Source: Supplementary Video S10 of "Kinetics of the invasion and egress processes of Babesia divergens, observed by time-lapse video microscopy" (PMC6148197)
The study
The authors film live, asynchronous cultures of the parasite Babesia divergens (Bd Rouen 1986 strain) in human A+ erythrocytes, to follow how parasites enter and leave the host cells and how long this takes.

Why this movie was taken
It is the example of an erythrocyte at the "multiple parasites" stage, meaning one cell holding more than four parasites; these can be a mix of single parasites, paired pyriforms (two attached pear-shaped sister cells) and tetrads (four attached sister cells). Single panel, confocal fluorescence merged with bright field (grey). Red: PKH26, a lipid dye labelling erythrocyte plasma membrane. Green: MitoTracker Green, labelling parasite mitochondria. Cells are in suspension at 37 °C and 5% CO2, 63x oil objective. One frame per 1 s; the printed clock runs 0 to 67 s. No scale bar is seen in the supplied frames; uninfected erythrocytes average about 8.2 µm across.

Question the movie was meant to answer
What do the parasites and their host erythrocyte do over about a minute, and does the shape, size or appearance of the erythrocyte change?

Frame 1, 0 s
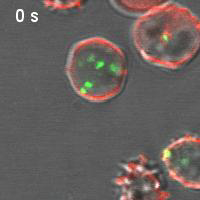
The central erythrocyte is serving as a crowded but still sealed nursery for *Babesia divergens*. Mature human red cells have no mitochondria, so the five or six MitoTracker foci inside it mark parasites, fitting the "multiple parasites" stage. The count is provisional, because the dimmer foci probably lie out of the focal plane and the dye does not outline parasite bodies. Two foci lie close together by the membrane and could be attached sisters or just neighbours.

In other work, a *Babesia* merozoite invades, comes to lie directly in the host cytoplasm, feeds there and divides by binary fission into paired pyriforms, then sometimes tetrads. Further rounds of division of such forms build the multiparasite stage [PMC7565898]; more than one invasion could also add parasites. A single frame cannot tell which route filled this one.

The host looks intact but not relaxed: PKH26 traces a continuous, slightly angular membrane, about a tenth longer one way than the other, and a small membrane point sits directly beside one parasite, which may be pressing there. It lacks the many spicules of the crenated erythrocyte nearby, whose cause is unknown. Two neighbours also carry parasite signal; in one, a focus coincides with the membrane, so it could be inside or attached outside.

The next minute tests whether the parasites move within the host, and whether this load deforms, swells or ruptures it.

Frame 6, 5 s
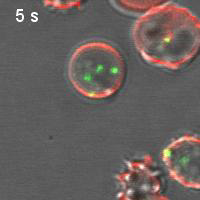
The host erythrocyte abruptly rounds up while still holding its parasites. For four seconds its outline barely changes, then within one second it becomes circular: its long axis shortens by about a tenth and its mean diameter by about 6% in this section. The membrane point beside one parasite disappears. Most of the bright-field halo at its edge fades in the same second, yet the interior stays darker than the medium, so it probably still holds much of its haemoglobin. Neighbouring cells keep their outlines, so the change is local to this cell.

In other work on *B. divergens*, parasites often deform the host first; the cell then rounds up and shrinks in diameter as its membrane is permeabilized, probably by secreted lytic factors [PMC12872469]. The same could be happening here, but no permeability marker is present, and a tilt or vertical shift could contribute. PKH26 still traces a closed rim, but cannot exclude small leaks. No parasite is outside yet, although one refractile body now lies on the membrane.

Before the rounding, the two foci near the membrane shift relative to each other and the inner one fades by 4 s, suggesting parasite movement in depth and weakening the case for a rigid pair. Dim foci on the opposite side fade afterward, probably leaving focus.

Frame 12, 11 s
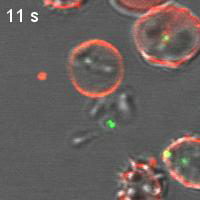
The parasites are leaving: within a second of the rounding, at least two elongated bodies are already outside, and others follow over the next five seconds from the same sector of the host surface, where a body already lay on the membrane at 5 s. That timing makes the rounding look like a prelude to egress and weakens the tilt explanation. Shared exit points suggest one or a few local breaches rather than a general burst.

By 6 s the last of the host's bright-field halo is gone and its interior has brightened about halfway to the level of the medium, so it has probably begun releasing haemoglobin and is becoming a ghost; its neighbours do not change. PKH26 nevertheless traces a nearly round rim of almost constant width. In other work, the permeabilized *B. divergens* host likewise stays intact, whereas *Plasmodium* egress fractures the red-cell skeleton [PMC12872469].

Almost all MitoTracker signal disappears from this cell's parasites at 6-9 s, although their refractile bodies are visible inside and out. It returns in some at 10 s and the neighbours keep theirs, so the parasites probably left the optical section together, and focus counts underestimate the load.

The first parasite out covers more than 3 µm in the first second, slows, then jumps over 2 µm again at 9 s. Such stop-and-go movement fits motility better than a single expulsion; in other work, blocking actin lets *B. divergens* permeabilize its host but not escape [PMC12872469]. At least two bodies remain inside. A PKH26-positive fragment appears beside the ghost from 9 s, perhaps shed membrane, but its source is unseen.

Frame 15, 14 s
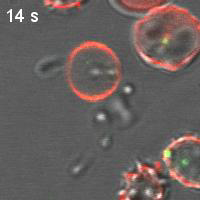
Another parasite leaves through a different part of the host surface, far from the first exit sector. A body inside abuts the membrane at 11 s, raises a slight bulge at 12 s with a faint MitoTracker focus behind it, straddles the rim at 13 s and lies mostly outside at 14 s, its rear still close to the ghost. Passage above or below the cell is possible, but the bulge favours a real crossing.

At 14 s the whole ghost is displaced about half a micrometre, mainly toward the departing parasite, while the neighbouring erythrocytes hardly move. The parasite is therefore probably still gripped at its rear and is pulling the ghost along.

This revises the single-sector picture: either there is a second breach, or the parasite makes its own. By now, seconds after the apparent haemoglobin loss, little internal pressure should remain, so the parasite's own motility probably drives this exit. The farthest free parasite supports motility too: it barely advances, then speeds up again, unlike a passively expelled body. Other free parasites turn toward end-on views.

PKH26 still traces a near-circular rim of similar size, so any opening is small, reseals or lies out of plane. Two elongated bodies, or an attached pair, remain inside and shift toward the opposite membrane.

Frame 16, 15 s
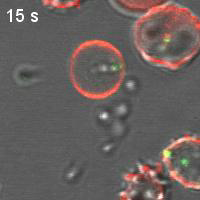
The parasite that was crossing the membrane is now fully free and leaves quickly: after about three seconds getting through the rim, it travels nearly half a ghost diameter in one second, roughly 3 µm if the ghost is about 7 µm wide. Its broad end leads, with a faint tapering trail pointing back. In *B. bovis*, gliding merozoites also travel with the apical end in front [PMC3323635], so leading with one end fits active movement, although the apical end cannot be identified here.

As the parasite lets go, the ghost springs back about half a micrometre to where it was before being drawn after the parasite. That looks like the release of a tight grip on the parasite's rear, and suggests the ghost is lightly held in place, rather than a push-off. A squeeze from the closing hole could have added to the final jump, but this cannot be separated from motility.

The PKH26 rim is closed and unchanged in size where the parasite left, favouring a small, self-sealing hole.

Inside, the two remaining bodies draw closer together, and MitoTracker signal appears in the outer one, against the opposite membrane. Its mitochondrion has probably entered focus as it presses there; no exit is visible yet.

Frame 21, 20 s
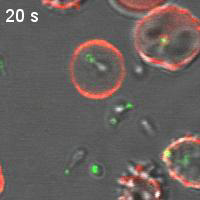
The escaped parasites stay active and may be separating from their sisters, while the remaining occupant pivots inside the empty ghost. Four free bodies beside the ghost resolve by 18-19 s into a cross whose tapered ends converge, resembling a tetrad that left together. At 20 s this breaks up and one slim parasite lies apart; chance crowding could also produce the cross.

Inside, the MitoTracker-positive end sweeps along the membrane through more than a third of a turn, while the refractile end stays near the centre. This may be active pivoting rather than drift, though the frames do not show what drives it. A free parasite shows the same layout, a broad body with MitoTracker signal at its narrow tip, and similar length, so the occupant may be one pear-shaped parasite. In another movie of this study, however, an attached pair shows two knobs only about 2 µm apart, so length does not decide between one parasite and a joined pair.

More free parasites gain MitoTracker signal as they turn, supporting the focal-plane explanation. The PKH26 rim stays round and closed. A small PKH26-positive fragment again passes by at 18-19 s; its origin is unseen.

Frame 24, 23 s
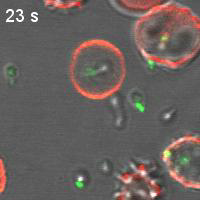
A released parasite has now reached a new erythrocyte, a possible first step from egress to reinvasion. The free body lying between the ghost and its larger infected neighbour elongates at 21 s as MitoTracker signal appears, lies beside the neighbour's membrane at 22 s and touches it at 23 s. In other work, *B. divergens* contact is followed by strong host deformation before entry [PMC12872469]. Only contact is visible here, without clear membrane denting, so attachment is unproven; that neighbour already carries a parasite focus, so entry would add to its load.

The two parasites beside the ghost line up at 21 s and separate by 22 s. One then turns over, while the other stays near the ghost's outer surface, perhaps by chance.

Inside, the occupant's MitoTracker-positive end keeps swinging until 22 s, then largely stalls, well short of the rim, so nothing shows it probing the membrane for an exit. The PKH26 rim remains round and unchanged in size.

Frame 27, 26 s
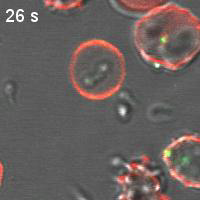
A freed body now flexes along its whole length. The slim one beside the ghost is straight at 23 s, hooks at 24 s, curls into a C at 25 s and looks compact and refractile at 26 s. A single cell bending like this would probably use its actin-myosin motor and cytoskeleton. The body shows two similar refractile ends, however, so it could also be two joined sisters folding at their junction, and turning end-on could add to the curl. Its MitoTracker-bright companion moves back beside the ghost.

The parasite at the infected neighbour stays within its own length of the membrane but separates slightly at 25 s. It returns at 26 s with its refractile end in view, consistent with loose, reversible contact and reorientation; no denting or entry is visible. Another reaches the crenated erythrocyte's edge by 26 s, though overlap could mimic contact.

Inside the ghost, the occupant turns a little further, so its stall at 23 s was only partial. Its two refractile ends suggest attached sisters, but one elongated parasite remains possible. The PKH26 rim is unchanged.

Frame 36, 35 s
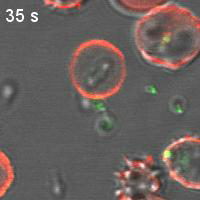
The freed parasites touch new erythrocytes without committing to them. The one at the infected neighbour leaves the membrane by 28 s; a body that is probably the same parasite lies just below it at 30 s, touches its edge again at 31 s, is away by 32 s and turns MitoTracker-positive by 35 s. The parasite beside the crenated cell also departs by 29 s. In other work, *B. divergens* strongly deforms an erythrocyte for several seconds after contact before entering [PMC12872469]. Neither cell is dented, so these contacts probably never got that far.

A further body, probably the one from the crenated cell, becomes MitoTracker-positive at 32 s and reaches the two parasites beside the ghost at 33 s, showing how readily free parasites meet by chance.

Those two change places: the MitoTracker-bright one slides about 3 µm along the rim and from 28 s rests its bright end against or near it, now looking slim. The one that curled into a C stays compact, then bends and swivels; from 29 s its narrow tail points back to that bright end, meeting it by 32 s. They may be sister pyriforms touching by their tips, though two neighbours could also crowd together.

Inside, the occupant rocks slightly with no net progress. The PKH26 rim is unchanged, so the ghost's outline looks stable.

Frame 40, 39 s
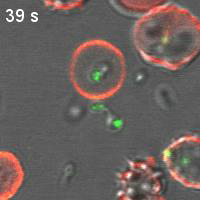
The freed parasites keep reorienting without covering much ground. The club-shaped one farthest from the ghost swings its narrow tail from pointing toward the ghost at 36 s to pointing almost directly away by 39 s, in one direction at about 45° per second, while its body stays roughly in place. Such a steady turn suggests active pivoting, though the nearest erythrocyte is drifting, so flow could help, and rotational Brownian motion also turns cells this small. MitoTracker marks the tail tip at 36-37 s, so the mitochondrion reaches the narrow end, away from the broad end.

The two parasites beside the ghost bend and swivel yet remain end to end, with a fine bridge visible at 39 s. Sister pyriforms joined by their tips would look like this, but so would one parasite's thin neck lying against its neighbour.

Inside, the occupant foreshortens as one end draws toward the ghost's centre and becomes MitoTracker-bright, probably by tilting, so it is still moving. The PKH26 rim is unchanged, and no new contact or exit is visible.

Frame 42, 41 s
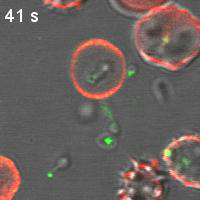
The freed parasites now move independently. Within a second of 40 s, one swings from an end-on view to lie almost against the ghost with MitoTracker signal in view, while the companion beside the ghost moves about 1.5 µm outward. A blurred third body shifts in yet another direction. These divergent paths argue against shared flow and suggest motility, although Brownian motion moves cells this small appreciably in a second.

The slim parasite straightens to point away from the ghost, its mitochondrion now a long thread leading to a refractile knob beside its companion. That knob may be its own broad end, so the fine bridge seen at 39 s could be its neck rather than a link between sisters.

Inside, the occupant tilts back by 40 s, showing two knobs and a connecting shaft. The club-shaped free parasite has the same layout, with MitoTracker reappearing at its tip as it turns more slowly, which would suit a single occupant; an attached pair would also show two knobs. The PKH26 rim stays round and closed.

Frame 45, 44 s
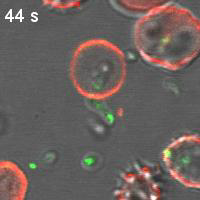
The freed parasites are separating from neighbours, but some probably still travel as joined sisters. The slim parasite's companion moves away without dragging it, opening a gap of several micrometres by 44 s, so they were not firmly tethered.

The club-shaped parasite shows MitoTracker signal in both ends at 42-43 s, in two similar lobes joined by a narrow waist. The slim parasite also shows two MitoTracker-positive lobes, one near the ghost rim. Paired pyriforms would explain this, weakening my single-parasite reading, though one elongated mitochondrion remains possible.

The club-shaped body comes within about a micrometre of another erythrocyte, which also drifts toward it; no contact is clear. Another parasite slips between ghost and infected neighbour without denting either.

Inside, the occupant's MitoTracker-positive end swings again around its steadier refractile end, without reaching the rim. A PKH26-positive fragment appears beside the ghost at 43 s, possibly shed membrane, but the ghost's rim remains closed.

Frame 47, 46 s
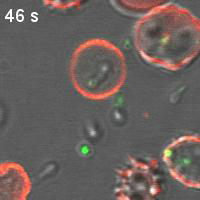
The freed parasites keep pivoting and tilting, and their changing views now favour single, asymmetrical cells. At 45 s the club-shaped parasite lies flat, showing a broad body and thin tail ending in a small knob where MitoTracker shone at 44 s. My "two similar lobes" probably overstated the case for paired sisters. At 46 s its tail points toward the neighbouring erythrocyte but stops about a micrometre short. A notch appears in that cell's membrane several micrometres from the tail tip, so rolling or bending explains it better than invasion.

The parasite beyond the ghost passes through a compact, probably end-on view and reverses its tilt, its mitochondrion threading into the narrow tail. The slim parasite's bright MitoTracker end becomes a refractile knob within a second, probably by tipping out of plane.

Inside, the occupant pivots slightly without approaching the closed PKH26 rim. The PKH26-positive fragment passes the slim parasite and moves away, so it is not tethered there.

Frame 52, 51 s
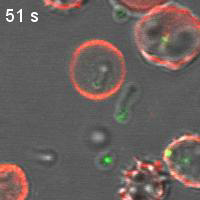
The freed parasites are still dispersing, and one now reaches a fresh erythrocyte. The parasite in the gap between ghost and infected neighbour touches or overlaps the ghost's rim at 47 s, leaves within a second, then travels about 4 µm and lies at the edge of the erythrocyte beyond by 51 s. That membrane is not visibly dented, so this is contact at most. Another approaches the crenated cell at under 1 µm/s; its MitoTracker signal disappears at 49 s and returns, probably from movement in depth. Both could be swimming or drifting.

The club-shaped parasite swings its tail off its neighbour. MitoTracker marks the tail tip at 49 s, supporting a single cell, and the neighbour's notch has smoothed out, further against invasion.

The slim parasite unfolds to about 5 µm, MitoTracker-positive at one broad end. Its other end also looks rounded, so paired pyriforms remain possible for this one.

Inside, the occupant still pivots around its refractile end, and the PKH26 rim keeps its size.

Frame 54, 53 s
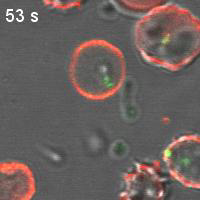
The parasites' new contacts again prove brief. The one at the far erythrocyte's edge pulls about 2 µm away by 52 s, then blurs near that cell by 53 s; the undented membrane suggests it never committed to entry. The one nearing the crenated cell turns sideways without getting closer, and its bright MitoTracker focus fades within a second, probably by tipping in depth.

Inside the ghost, the occupant's MitoTracker-positive end sweeps about 45° around its nearly fixed refractile end. Its signal becomes two spots along the shaft at 53 s, consistent with an elongated mitochondrion coming into focus. Its tip is about 1 µm from the closed PKH26 rim, with no bulge.

Outside, the slim parasite rotates until its less labelled end appears to touch the ghost, perhaps by chance. The club-shaped parasite swings its tail about 30°, but the neighbouring erythrocyte drifts the same way as its body, so flow probably explains much of its travel.

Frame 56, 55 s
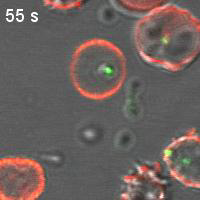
The last occupant tips toward the optical axis inside the ghost, which explains its sudden MitoTracker brightening. Its two mitochondrial spots merge into one strong focus as its two ends come from about 2 µm to under 1 µm apart. An elongated mitochondrion seen nearly end-on stacks its signal in one place, so increased mitochondrial activity need not be involved. The labelled end moves away from the PKH26 rim, which stays closed.

Outside, the slim parasite drifts about 1 µm off the ghost without pulling on its rim, so that apparent contact was not firm. MitoTracker runs from its lower lobe through its waist at 55 s, favouring one elongated cell, although joined sisters remain possible.

The club-shaped parasite turns its tail about 30°, alongside the approaching erythrocyte. Its body barely moves while that cell drifts over 1 µm, so my flow explanation does not fit here. No denting shows invasion. The parasite near the crenated cell and the one near the far erythrocyte both move off.

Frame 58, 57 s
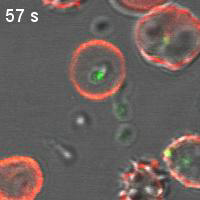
The occupant keeps turning inside the ghost without leaving: its MitoTracker-positive end swings about 90° around the nearly fixed refractile end in two seconds. By 57 s a dimmer lobe lies beside the bright focus, so the mitochondrion is probably tilting back into the section. The PKH26 rim stays closed and round.

Outside, three freed parasites approach the ghost from different sides by 56 s, so one shared current cannot explain it. The parasite on the far side of the ghost, near the uppermost cells, moves in by about 2 µm. The slim one slides sideways to touch or overlap the rim and stays there. Opposite the first, a third jumps about 2.5 µm with its broad end leading, stops short, then retreats. Motility could drive that jump, but chance Brownian displacement remains plausible, and the retreat argues against attraction.

The club-shaped parasite swings its tail off the neighbouring erythrocyte and moves about 1.5 µm away, leaving its membrane undented: another encounter without entry.

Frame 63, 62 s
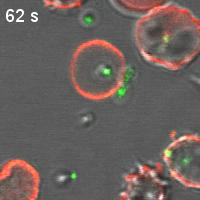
Two freed parasites come together against the spent ghost. The one nearer the crenated cell reaches the slim parasite by 59 s, making a three-lobed chain, and by 62 s two strong MitoTracker lobes lie along the rim without clearly denting it. Motility or chance could bring them there, and overlap now hides which lobe belongs to which cell.

The club-shaped parasite brings its broad end to within about 1 µm of the neighbouring erythrocyte at 59 s, while its tail swings more than 100° over four seconds to point away. That could be reorientation, but it comes no closer; the host's fold deepens on a different side, so invasion is unlikely to cause it.

Inside the ghost, the occupant dims as it lies flat at 61 s. A second later MitoTracker shines near its former refractile end. It may have tipped end-on, or a second mitochondrion may have entered focus, so my steady single-cell pivot is less certain and attached sisters remain possible. The PKH26 rim stays closed.

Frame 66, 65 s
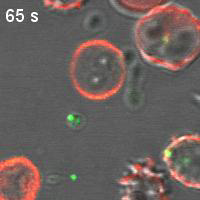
The last occupant turns flat in the ghost, and its form again favours attached sisters. Its MitoTracker focus vanishes by 64 s, leaving two similar refractile knobs more than 2 µm apart, as paired pyriforms would show, although one elongated cell is possible. It still does not press on the closed PKH26 rim.

Outside, the gathering against the ghost breaks up within two seconds. The bodies lose MitoTracker signal at 63 s, then an elongated one tilts off the rim while a compact one stays beside it, so the three-lobed chain was a chance crowd. Foci in the infected neighbours stay bright and the club-shaped parasite's returns at 65 s, so the losses reflect movement in depth, not bleaching.

The club-shaped parasite extends to about twice its apparent length, probably by flattening into the section. Its broad end comes within about 1 µm of the neighbouring erythrocyte, while MitoTracker marks the trailing tail tip. That cell's fold smooths out, but no contact or entry is visible.

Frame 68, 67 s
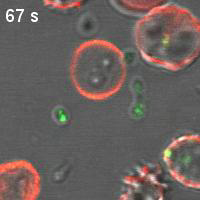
The movie ends with an incomplete egress: most visible parasites are free, but one elongated occupant or an attached pair remains in the ghost. Its two refractile knobs keep their spacing and rotate only slightly, without MitoTracker signal, and the closed PKH26 rim stays round. After its abrupt rounding and probable haemoglobin loss, the host has kept a resealed or only locally breached membrane.

The elongated body beside the ghost moves about 2 µm along and off it. MitoTracker appears first in one lobe, then in both by 67 s, with a narrow waist between them, favouring paired sisters that left still joined, though one elongated mitochondrion could span both.

The club-shaped parasite swings its tail about 45° within the last second, loses its tail-tip signal, probably by tipping, and moves about 1 µm farther from the undented erythrocyte. A compact parasite tumbles 2 µm away. Across this minute, no free parasite visibly invades.

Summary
*Babesia divergens* multiplies inside erythrocytes, then must leave to infect others. At 0 s the host holds several parasites, marked by five or six MitoTracker foci, within a continuous, slightly angular PKH26-labelled membrane. At 5 s it abruptly becomes circular, its long axis about a tenth shorter and its mean diameter about 6% smaller, and its bright-field halo mostly fades. Within another second parasites are outside and the interior brightens, suggesting haemoglobin loss. Almost all their MitoTracker signal vanishes at 6-9 s and later returns, probably because they left the optical section. More leave from the same sector until about 11 s. Another crosses elsewhere at 12-14 s, drawing the ghost half a micrometre along, and jumps free at 15 s as the ghost springs back. Motility probably drives these exits, but no force was measured.

The ghost then stays round, its rim apparently closed. One occupant, elongated or more probably an attached pair, turns inside until 67 s. Freed parasites tilt, pivot and disperse. Their contacts with other erythrocytes (about 23-31 s and 51 s) are brief; none visibly invades. Vanishing foci mostly reflect parasites tilting or moving out of focus.

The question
The movie answers this partly. The parasites leave in a staggered egress, mostly between 5 and 15 s, and at least five bodies are free at 67 s. The host does change: compare the angular, haloed cell at 0 s with the circular, halo-free ghost at 20 s. The change occurs at 5-6 s; the mean diameter then recovers slightly, and at 41, 53 and 67 s it is about 3% below the start. The change is mild: in another movie of this study, a host shrank by about a quarter before an attached pair left. One optical section cannot give volume, show the breach or count every parasite, and haemoglobin loss is inferred. The movie also catches only the last seconds of the intact multiple-parasite stage, so it says little about how stable that stage is.

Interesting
1. The host rounds about one second before parasites appear outside. In other work on *B. divergens*, rounding accompanies membrane permeabilization, probably by secreted lytic factors, and escape follows about a second later [PMC12872469]. The order here fits, but permeability was not reported. Fast volumetric imaging with a permeability tracer, with and without kinase or protease inhibitors, could test whether permeabilization comes first when many parasites share one cell.

2. The PKH26 rim looks closed after parasites cross, and a resident remains for the last 52 s. Permeabilized *B. divergens* hosts keep an intact outline in other work [PMC12872469], so a closed rim does not mean a sealed cell. The resident's two refractile knobs, over 2 µm apart at 64-67 s, resemble an attached pair in another movie of this study, so it may be trapped because it has not separated. Dextrans of several sizes added after egress would show whether the ghost is open; longer filming would show whether the resident leaves.

3. Freed parasites pivot, fold and touch erythrocytes without entering. In other work, contact leads to strong host deformation for about 6 s and entry by about 11 s [PMC12872469]; here no clear denting follows contact. They may lack invasion readiness, or still be joined sisters, as the two-lobed body at 67 s suggests. The C-shaped fold at 24-25 s could be active bending or a pair hinging, and Brownian motion contributes to the turning. Tracking parasites with a plasma-membrane and nuclear label, with and without cytochalasin D, would separate these possibilities.

